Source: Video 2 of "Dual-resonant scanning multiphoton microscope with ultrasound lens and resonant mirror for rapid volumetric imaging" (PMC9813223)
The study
The authors build a multiphoton microscope that scans z with an acoustic (TAG) lens, x with a resonant mirror and y with a galvanometer mirror, sampling one pixel per laser pulse, and test how well it records volumes at high speed.

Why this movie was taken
It is a test of imaging a fast-moving object. There are no cells; the sample is a 10-µm fluorescent bead (green, multiphoton-excited fluorescence) moved over 200 µm along x at a stated speed of 6000 µm/s. The red box outlines the imaged volume, 343 × 80 × 120 µm, with numbered ticks (presumably µm). The bead was recorded at 30 volumes per second (256 × 256 × 80 voxels) and at 120 volumes per second (256 × 64 × 80 voxels). The file should contain both; they probably play one after the other, so the clock may restart, but this is not certain. The printed clock is in seconds, 0.000 in the first frame and 0.320 in the last usable one.

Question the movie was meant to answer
How do the position, shape and brightness of the bead appear from volume to volume at each imaging rate?

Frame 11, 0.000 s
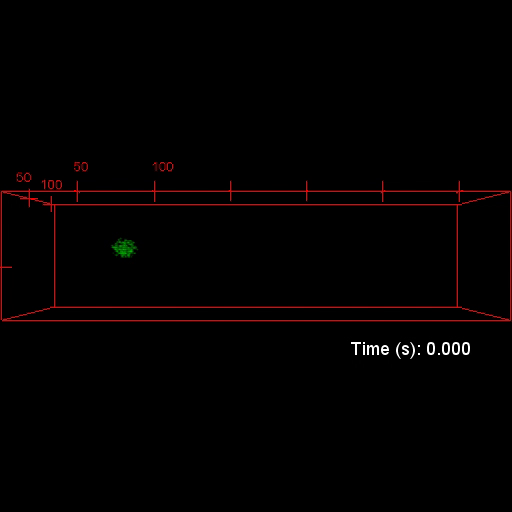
The system is a single 10-µm fluorescent bead, a non-living stand-in for something fast such as a flowing blood cell. Its dye emits only near the laser focus, where multiphoton absorption is likely, so the bead registers only when the scanned focus passes through it. The acoustic lens sweeps depth, the resonant mirror sweeps x and the slower galvanometer steps y, so different parts of the bead are sampled at different moments. An opening title card announces 30 volumes per second for this first recording. At the stated 6000 µm/s, the bead would travel about 200 µm during one such volume, nearly its whole range. The test is whether its position and shape survive that motion.

Here the bead lies toward one end of the volume, roughly 60–83 µm along x depending on its depth in this perspective view. It appears compact, slightly longer along x and larger than 10 µm, probably from optical blur. Full-speed motion at 30 volumes per second should shear it by about 25 µm during the y scan; the absence of a slant suggests that it is slow or at rest. Its speckle probably reflects few photons and unsampled voxels, not internal structure. One volume cannot establish speed or direction.

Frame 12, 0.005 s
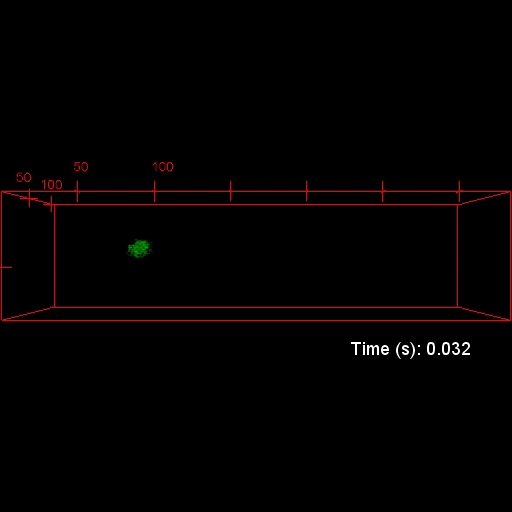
The bead has started moving along x, toward the far end of its range, but far more slowly than the stated 6000 µm/s. Its centre shifts by about 10–13 µm, depending on its depth in this perspective, while the printed clock advances 32 ms, one volume at 30 per second. That is a net speed of roughly 300–400 µm/s, whereas the stated speed would have carried it about 190 µm. The bead is probably just accelerating from rest. A fast out-and-back trip between samples is harder to reconcile with its compact image in both volumes.

The bead now leans faintly, its upper rows about 2–3 µm farther along x. At the net speed it should shift only 1–2 µm while its y rows are scanned, so a slightly larger lean would fit a bead already moving faster than the average for the step, although one faint lean is weak evidence. Its height and brightness hold steady, and the changed speckle probably reflects photon noise and a new set of sampled points.

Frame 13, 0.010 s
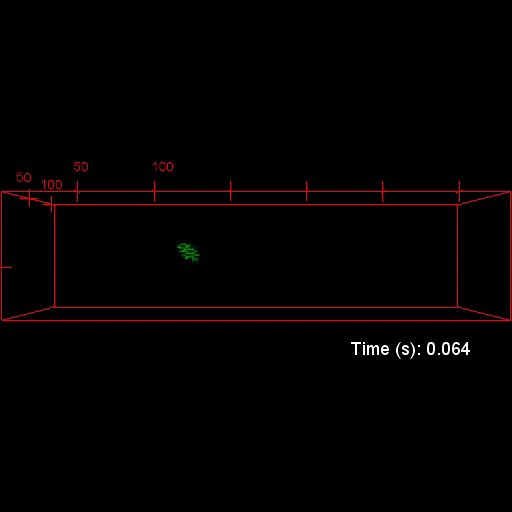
The bead is accelerating along x, and its motion now distorts its image. It has advanced another 32–42 µm, depending on depth, in 32 ms by the printed clock. That is roughly 1000–1300 µm/s, about three times the previous step. It also shifts about 2–3 µm downward in y.

Its once compact outline now leans strongly, with the lower rows 6–9 µm farther along the direction of travel. The galvanometer probably samples those rows later, after the bead has moved on. With a volume lasting about 33 ms, crossing the bead takes 4–5 ms, so the lean implies roughly 1500–2000 µm/s. Exceeding the average for the step, this supports acceleration. The faint lean one volume earlier ran the opposite way, which may mean the y scan reverses between volumes.

Its signal is thinner and striped, about a third lower in total, yet the lit points are nearly as bright as before. Fewer sampled points therefore probably account for the loss, not dimmer dye, since the bead barely moves between neighbouring rows.

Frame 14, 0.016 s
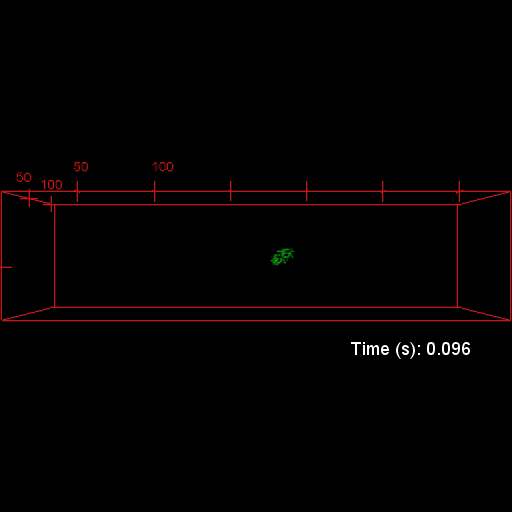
The bead is still advancing along x and covers about 63–80 µm in 32 ms by the printed clock, depending on its depth. That net speed of about 2000–2500 µm/s is nearly double the previous step, but still well below the stated 6000 µm/s.

Its lean has flipped: the upper rows now lie 7–9 µm farther along x, where the lower rows did before. The galvanometer probably records in both directions, sampling y downward in one volume and upward in the next. My earlier idea that the lower rows are sampled later may therefore hold only for alternate volumes. The lean is somewhat steeper than before, implying roughly 1900 rather than 1500 µm/s at the moment of sampling, so the bead is still gaining speed.

Alternatively, the bead may have passed its turning point unseen and be returning. If it keeps advancing and the lean flips back, bidirectional scanning gains support. The bead moves another 3–4 µm downward in y, the same way as in the last step and in proportion to its x travel, which suggests a slightly tilted path rather than a mismatch between opposite sweeps. Its signal stays about a third below the start.

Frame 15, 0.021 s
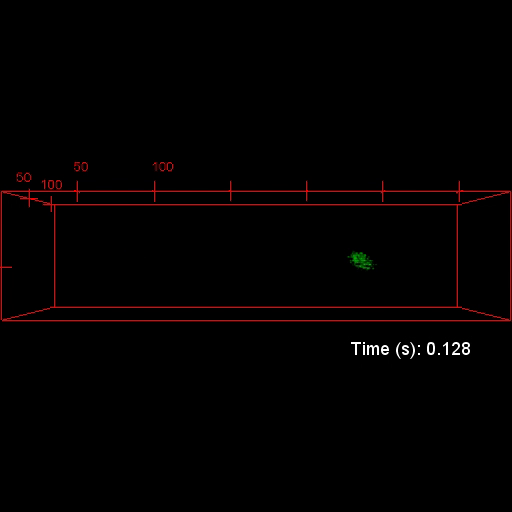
The bead keeps moving along x but has begun to slow, probably as its drive nears the far end of the move. It covers 52–68 µm in 32 ms by the printed clock, roughly 1600–2100 µm/s, less than in the previous step. Its total travel is now about 155–205 µm, depending on depth, so most or all of the stated 200-µm range has been used.

The bead's lean has flipped back, its lower rows again farther along x, while its advance continues. This supports y sampling in alternating directions and makes an unseen reversal at the last volume unlikely. The bead also moves another 2–3 µm downward in y, still in proportion to its x travel, which favours a path tilted slightly from the x scan axis over a mismatch between opposite sweeps.

Its lean, about 5–7 µm, is smaller than before, consistent with slowing, although the ragged edge limits that comparison. Its speckle is fuller and part of the lost signal has returned, which suggests that the earlier gaps were sparse sampling, not bead structure.

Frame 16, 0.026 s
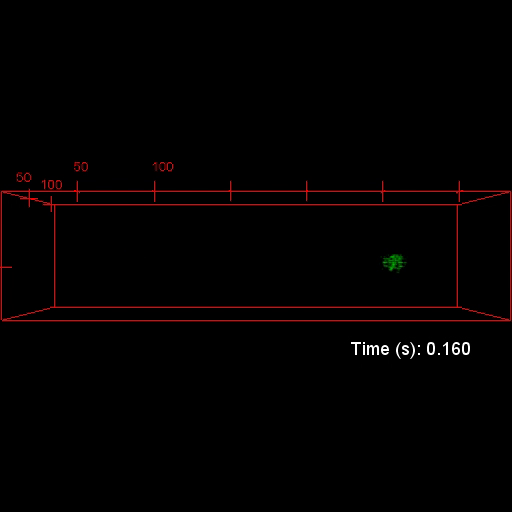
The bead keeps slowing as it nears the far end of its travel, while still moving in the same direction. Its net step is only about 21–28 µm, less than half the previous one, or roughly 650–850 µm/s by the printed clock. It drifts another 1–1.5 µm downward in y, again in proportion to its x travel.

Its lean has nearly gone, leaving a compact, roughly round image with perhaps a faint lean of the upper rows forward. With less motion during the y scan, the bead's image is less sheared, which supports real slowing. The faint upper lead is also the direction that alternating y sweeps would predict for this volume. The bead may have turned shortly before or after this sample; one position cannot tell.

The five steps rise and fall smoothly and total about 180–230 µm, consistent with one 200-µm sweep whose speed peaks midway. The whole crossing averages roughly 1100–1450 µm/s, about a quarter of the stated 6000 or less, so the stage probably spends the move accelerating and braking rather than cruising.

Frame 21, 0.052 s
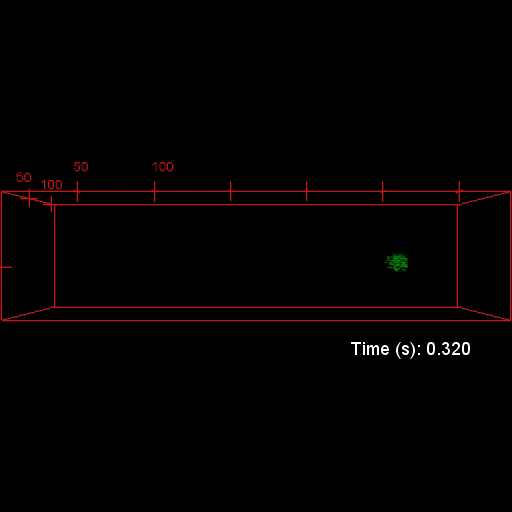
The bead has finished its move and come to rest. It creeps only another 2–3 µm forward, mostly in the first 32 ms by the printed clock, then stays within about 1 µm until 0.320 s. It has not reversed, so the turning point I proposed earlier is unlikely. This looks like a single move of about 200 µm, probably by a stage that accelerates, brakes and holds.

At rest the bead keeps an upright outline, which supports motion during the y scan as the cause of its earlier lean. It also holds its new y position, about 9–11 µm below where it started, so the drift came with the travel: the path is probably tilted about 3° from the x scan axis.

The resting bead is still about 15–20 µm wide, ragged and changing in speckle, pointing to blur, row jitter, incomplete sampling and photon noise rather than motion. Its signal has mostly recovered from the mid-move loss but stays about 15–20% below the first volumes and declines slightly while it rests. Mild bleaching, or less efficient sampling at this end of the field, could explain that.

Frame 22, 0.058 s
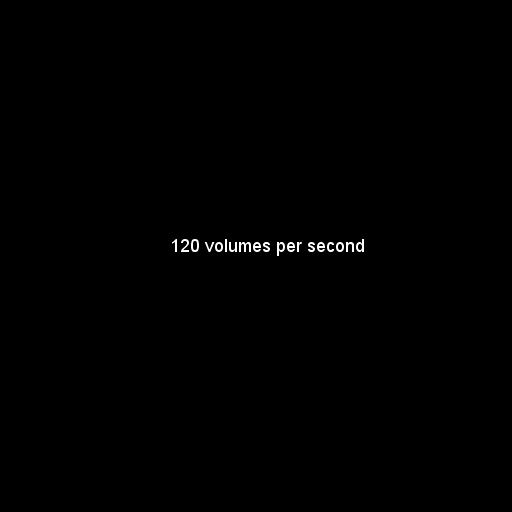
The bead is not shown at this moment; a title card announces the 120-volumes-per-second recording, so nothing about its motion or fluorescence can be read here. The move just seen was the 30-volumes-per-second recording, in keeping with its opening card and its 32-ms steps.

The bead then averaged about 1100–1450 µm/s and peaked near 2000–2500 µm/s. The stated 6000 µm/s was probably a commanded speed that the stage could not reach while accelerating and braking within 200 µm.

If the same move is repeated at 120 volumes per second, the bead should appear at about four times as many positions. Its lean should shrink to about 2 µm, because the y scan crosses it in roughly 1 ms. The cost should be coarser detail, with about 8 rows across 10 µm instead of 32.

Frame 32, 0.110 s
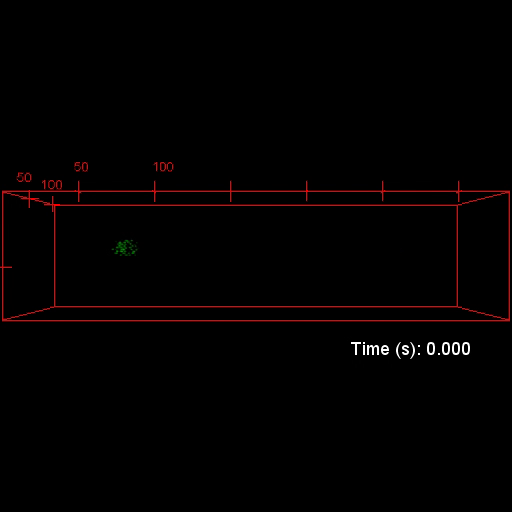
The bead is back near the start of its range for a second trial. The clock has restarted at 0.000, so this is a separate recording, and the title card identifies it as the 120-volumes-per-second one. The bead lies about 60–83 µm along x, depending on its depth, close to where the first move began, so the same move is probably about to be repeated. One volume cannot show whether it is already moving. It has no clear lean, but at this rate even the earlier peak speed would shear it by only about 2 µm.

Its image is dim and broken into scattered specks, about 17–22 µm along x but only 10–13 µm along y, and its total signal is a little over a third of that at the start of the first recording. Each volume lasts a quarter as long, so it receives a quarter of the laser pulses. Both settings define about 157 million voxels per second; a typical 80-MHz two-photon laser (PMC11892496) would supply only half as many pulses, so many voxels are probably never sampled. The extra x width is probably blur and row jitter rather than motion.

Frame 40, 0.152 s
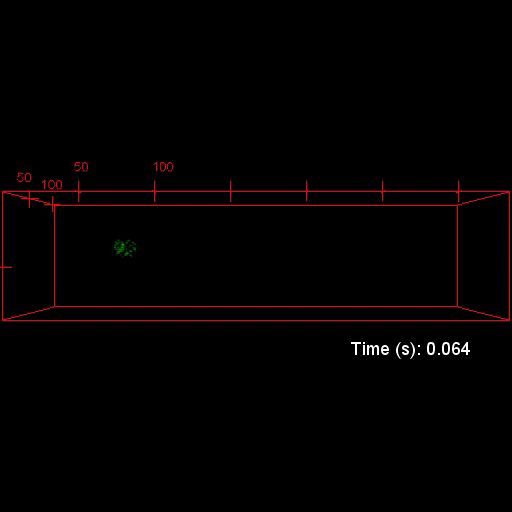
The bead is still at rest, waiting for its move to begin. Its centre stays within about 1–2 µm along x for 64 ms by the printed clock, no more than the scatter between neighbouring volumes, and it shows at most a slight, unsteady lean. In the first recording it had already shifted by 10–13 µm within 32 ms, so the stage and the scan probably do not start in step; the delay itself says nothing about bead speed.

The clock advances in 8-ms steps, which fits consecutive volumes at 120 per second and agrees with the title card.

The bead's y position alternates by about 0.6–0.8 µm from one volume to the next, roughly half a y row. A resting bead cannot do this, so opposite y sweeps are probably slightly misaligned.

The bead's specks rearrange in every volume while its position and overall brightness hold, as expected if each volume catches a fresh, small set of samples and photons from an unchanging bead. Its ragged outline, still roughly 15–22 µm along x, therefore comes from blur, jitter and noise rather than motion. These resting volumes give the baseline for judging any lean once it moves.

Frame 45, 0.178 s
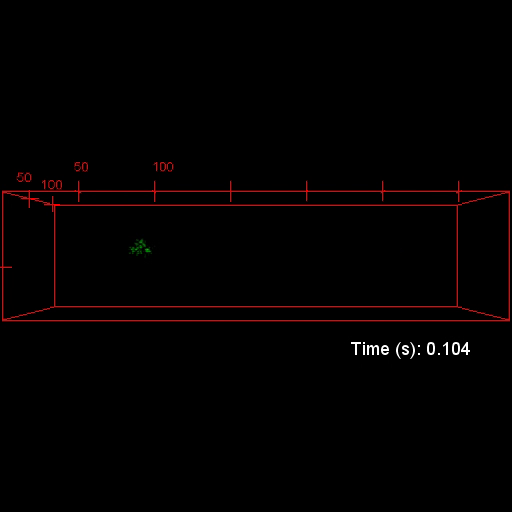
The bead starts its second move, in the same direction as the first, and is accelerating. It stays within scatter until about 0.080 s, may begin to creep by 0.088 s, then advances about 4–5 µm and 5–6 µm in the next two 8-ms steps, depending on depth. That is roughly 500–800 µm/s. Its 11–14 µm gain in 24 ms resembles the start of the first move, but the faster rate resolves the onset into several positions, where the 30-per-second recording showed one step.

The bead shows no consistent lean. At this speed it should shear by less than 1 µm while its y rows are scanned, too little to see through its ragged edge. At 0.096 s its image is narrower and its signal about a third lower, but both recover by 0.104 s, so this is probably sampling variation in one volume.

The bead's small alternating y offset continues up to the onset of motion, but its specks match alternate volumes no better than adjacent ones. Opposite sweeps therefore seem to shift the image without imposing a fixed pattern of sampled points.

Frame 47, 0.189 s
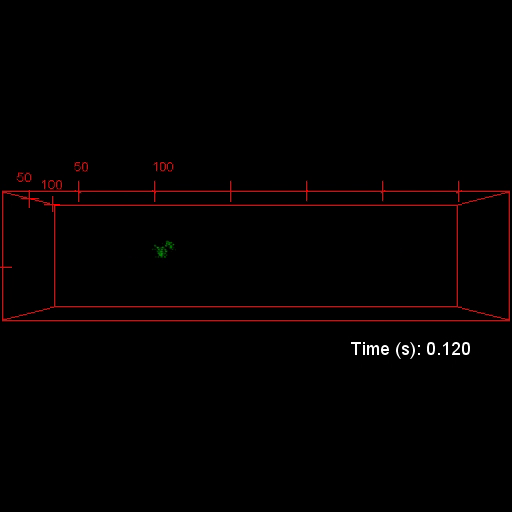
The bead is still accelerating through the early part of its second move. It gains about 6–8 µm and then 9–12 µm in successive 8-ms steps, depending on its depth, so its speed climbs from roughly 750–950 to 1100–1450 µm/s. It has now left rest by about 25–32 µm, following a ramp like that of the first recording, where one step averaged 1000–1300 µm/s. The faster rate catches the change in speed within that interval.

The bead's image now breaks into a larger lower clump and a smaller upper one, about 6–7 µm farther along x. Motion should shear it by only 1–1.5 µm in the roughly 1 ms the y scan needs to cross it, so speed alone cannot explain the split. Misplaced rows or sparse sampling probably exaggerate it. One volume earlier the lower rows were slightly ahead; that reversal fits alternating y sweeps but is too irregular to prove them. Overall brightness holds roughly steady, with no obvious signal loss as it speeds up.

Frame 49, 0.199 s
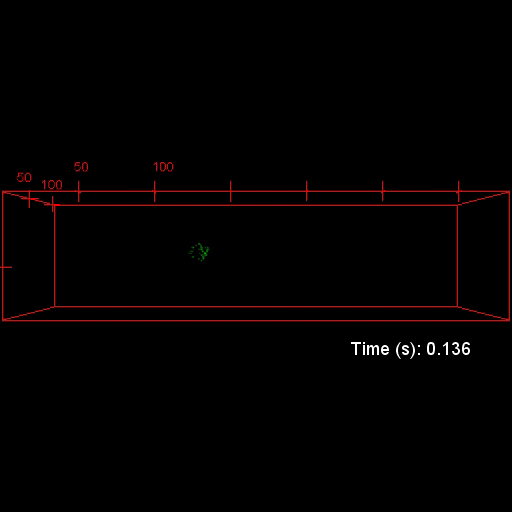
The bead is still accelerating toward mid-travel. It advances about 10–13 µm and then 15–19 µm in successive 8-ms steps, depending on its depth, so its speed climbs from roughly 1250–1600 to 1850–2350 µm/s. It is now about 50–65 µm from rest and approaching the 2000–2500 µm/s averaged in the first recording's fastest step. The smooth ramp suggests a repeat of the same move.

The bead's two clumps trade order first: the lower one leads by 6–7 µm at 0.128 s, reversing the previous split. That fits alternating y sweeps, but the lead is three to four times the roughly 1.5–2 µm of shear expected. At 0.136 s, when it moves fastest, it shows no clear split, only a sparse, open scatter of specks denser on the leading side. Row misplacement and uneven sampling therefore probably shape its image more than motion does.

Its total signal falls to about a third below the resting level at 0.136 s, through fewer specks rather than dimmer ones. The hollow look therefore probably reflects missed samples, not a hollow or bleached bead.

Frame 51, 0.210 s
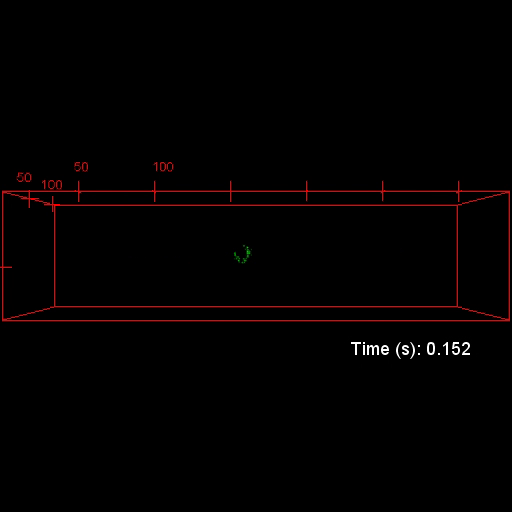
The bead is near mid-travel and close to its top speed, still moving the same way. It gains about 29–37 µm over 16 ms by the printed clock, depending on its depth, or roughly 1800–2300 µm/s. It is now some 80–100 µm from rest, about half the stated 200 µm. The second 8-ms step, about 16–20 µm, looks longer than the first, but its patchy outline leaves the centre uncertain by a few micrometres. The average matches the first recording's fastest step, supporting a repeat of the same move, still far below 6000 µm/s.

The bead now shows no single lean: two oblique arms meet at the top at 0.144 s and at the bottom at 0.152 s. Motion during one y sweep, about 2–2.5 µm of shear, cannot make opposing arms. They probably trace where the x and depth scans coincided at the bead from row to row, with the y sweep perhaps reversing between volumes.

Its total signal drops to about half the resting level at 0.144 s and about two-thirds at 0.152 s, while the remaining specks stay as bright as before. The empty centre is therefore probably unsampled bead, not lost dye.

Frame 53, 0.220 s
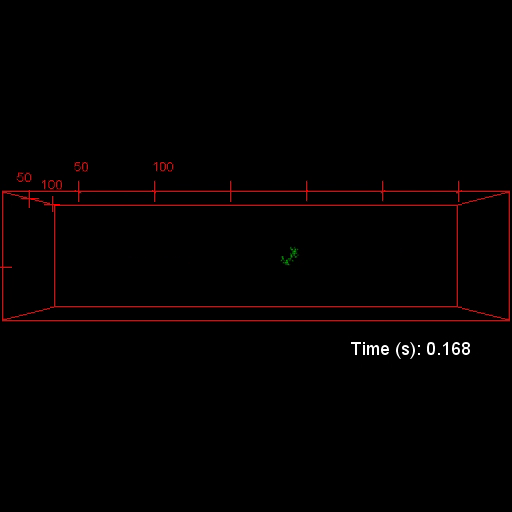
The bead is holding its top speed past mid-travel, still moving the same way. It covers about 31–40 µm in 16 ms, depending on its depth, or roughly 1950–2500 µm/s, and is now some 110–140 µm from rest. Its two 8-ms steps, about 16–20 and 15–19 µm, are indistinguishable given its ragged outline, so acceleration has probably ended, but braking is not yet evident. This peak matches the first recording's fastest step, so the 30-per-second average had not hidden a much faster burst.

The bead's oblique arms meet at the top at 0.160 s and at the bottom at 0.168 s. With the two earlier volumes, this makes four regular alternations, strengthening the case for opposite y sweeps mirroring one sampling pattern. Its leading part also switches from lower to upper, as alternating sweeps predict, but its 5–8 µm lead still exceeds the expected 2–2.5 µm of shear. Sampling gaps or row misplacement probably account for the rest. Its signal has partly recovered but remains about a quarter below the resting level, again through fewer specks rather than dimmer ones.

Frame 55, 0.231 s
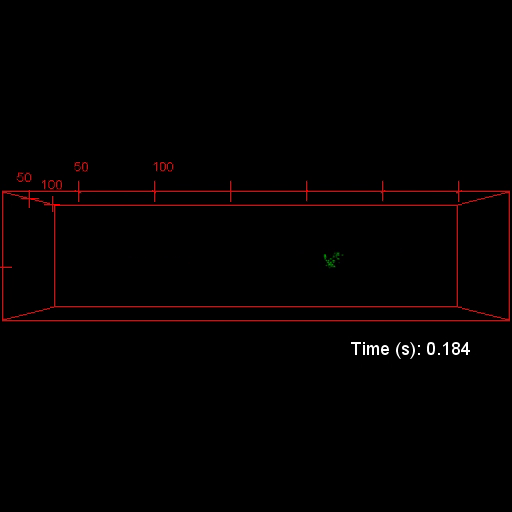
The bead has probably begun braking, a little beyond two-thirds of the way through its move, though it is still travelling in the same direction. It advances about 16–21 µm in the first 8-ms step, close to its top speed, but only about 11–14 µm in the second, so its speed falls from roughly 2000–2600 to 1350–1800 µm/s. It is now some 140–175 µm from rest. The drop exceeds the few-micrometre uncertainty of its patchy centre, but it rests on one step. The first recording slowed over a similar part of the range, which suggests the stage decelerates to stop near 200 µm.

The bead's oblique arms cross near its middle at 0.176 s, then meet at the bottom at 0.184 s. The bottom junction returns on schedule, but the crossing blurs the strict mirror pattern I described earlier, so a drifting overlap between the x and depth scans may also contribute. Its signal stays about a third below the resting level, so the start of braking brings no immediate recovery.

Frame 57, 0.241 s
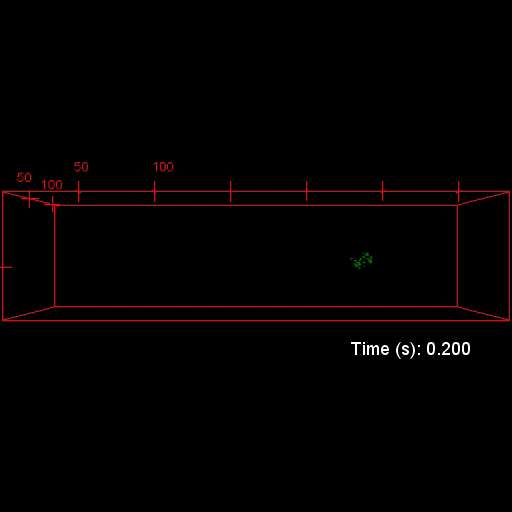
The bead is still braking as it approaches the end of its move. Its centre advances about 11–14 µm and then about 10–12 µm in successive 8-ms steps, depending on its depth, or roughly 1350–1700 and then 1200–1550 µm/s. The first step is no shorter than the one before it and the second only slightly shorter, but both are well below the top speed, which makes the earlier suggestion of braking much firmer. The bead is now some 160–200 µm from rest, in line with the first recording's slowing as it neared its stop.

Its sampled pattern changes from a broken ring, densest on the trailing side and along the bottom, to a lower trailing clump and an upper leading one. The leading part still switches from lower to upper, as alternating y sweeps would predict, but the arms do not meet at the top at 0.192 s, so the mirror pattern I described is not strict. The upper clump's 6–8 µm lead persists despite the lower speed, where shear should be only 1–2 µm. Uneven sampling or row misplacement therefore probably dominates. Its signal remains about a fifth to a quarter below the resting level.

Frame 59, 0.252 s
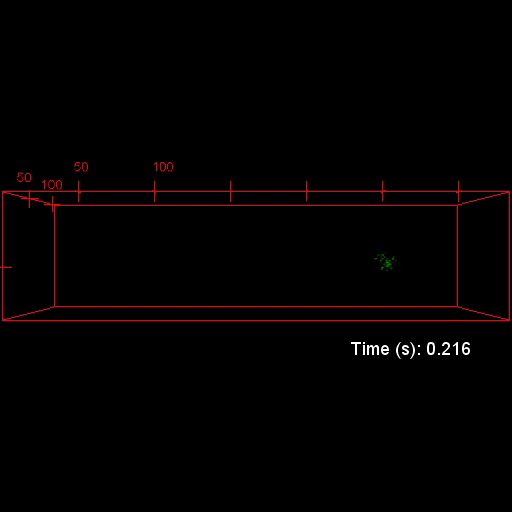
The bead is still braking near the end of its move, without reversing. It gains about 16–20 µm over 16 ms by the printed clock, depending on its depth, for an average near 1000–1250 µm/s, down from about 1300–1650 over the previous interval. Its 8-ms steps, about 9–11 and then 7–9 µm, shorten steadily. Now some 175–220 µm from rest, it has covered most of the distance travelled in the first recording, so a stop is probably close.

The bead's lower part leads by about 4–5 µm at 0.208 s, reversing the previous lean as opposite y sweeps predict. At 0.216 s, however, it forms a dense core with specks above on both sides and still a slight lower lead, not the expected upper one, so the alternation breaks. Motion should now shear it by only about 1 µm, so uneven sampling still dominates its shape. Its signal falls again at 0.216 s, to about 40% below the resting level, although the bead is slowing, so speed alone does not set how much of it is sampled.

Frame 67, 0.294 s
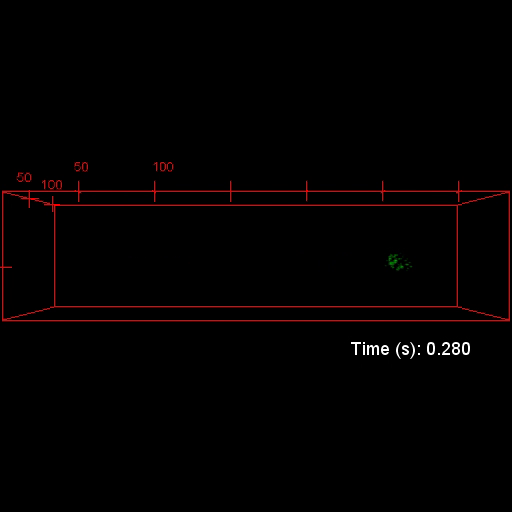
The bead finishes its second move and comes to rest. It advances about 4–5 µm in the first 8 ms by the printed clock (roughly 500–600 µm/s) and another 4–5 µm over the next 16 ms. From 0.240 to 0.280 s its centre stays within about 1–2 µm, with no reversal. It has travelled some 185–230 µm, matching the first recording, so the stage probably repeated the same accelerate, brake and hold move. Crossing in about 150–160 ms means an average near 1200–1500 µm/s, again far below 6000.

The bead's signal jumps by about half at 0.224 s, to near its level before the move, so the mid-move loss was temporary and not bleaching.

The bead's lower part still leads at 0.224 and 0.232 s. At rest its lean then alternates: the upper part is farther along x at 0.240, 0.256 and 0.272 s, the lower part at 0.248, 0.264 and 0.280 s. A lean that alternates without motion probably comes from mismatched opposite y sweeps or their sampling pattern. My treatment of the alternating lead during this move as motion shear exaggerated by sampling therefore gave motion too much weight.

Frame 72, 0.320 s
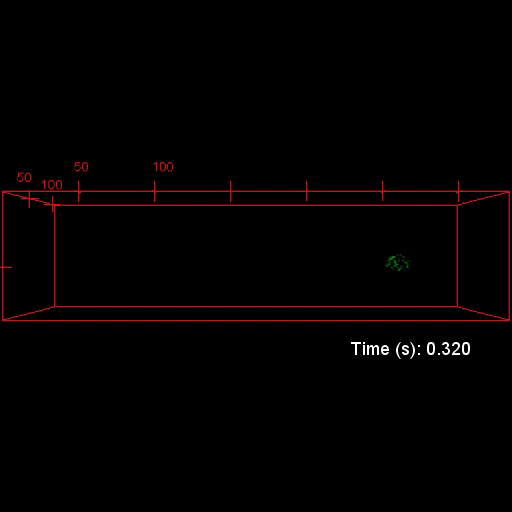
The bead stays at rest to the end of the 120-volumes-per-second recording, so the stage probably holds it where braking ended. Its centre remains within about 1–2 µm from 0.280 to 0.320 s, with no rebound or reversal.

The bead's lean fades into a rounder scatter at 0.296 and 0.304 s, with a modest upper lead at 0.312 s. My earlier account of a lean that alternates at rest was therefore too regular: opposite y sweeps may contribute, but chance photon arrival and uneven sampling probably also shape each volume. Its outline is still about 15–22 µm along x, as before the move, so motion is not needed to explain that width. Its signal slips slowly while it rests and ends about 20% below its level before the move, as it also did in the first recording. Slight bleaching or less efficient sampling at this end of the field could each explain that.

Across both recordings, 30 volumes per second gives the bead a fuller image but large jumps and a visible lean in motion; 120 resolves its acceleration and braking, at the cost of a sparse, poorly defined shape.

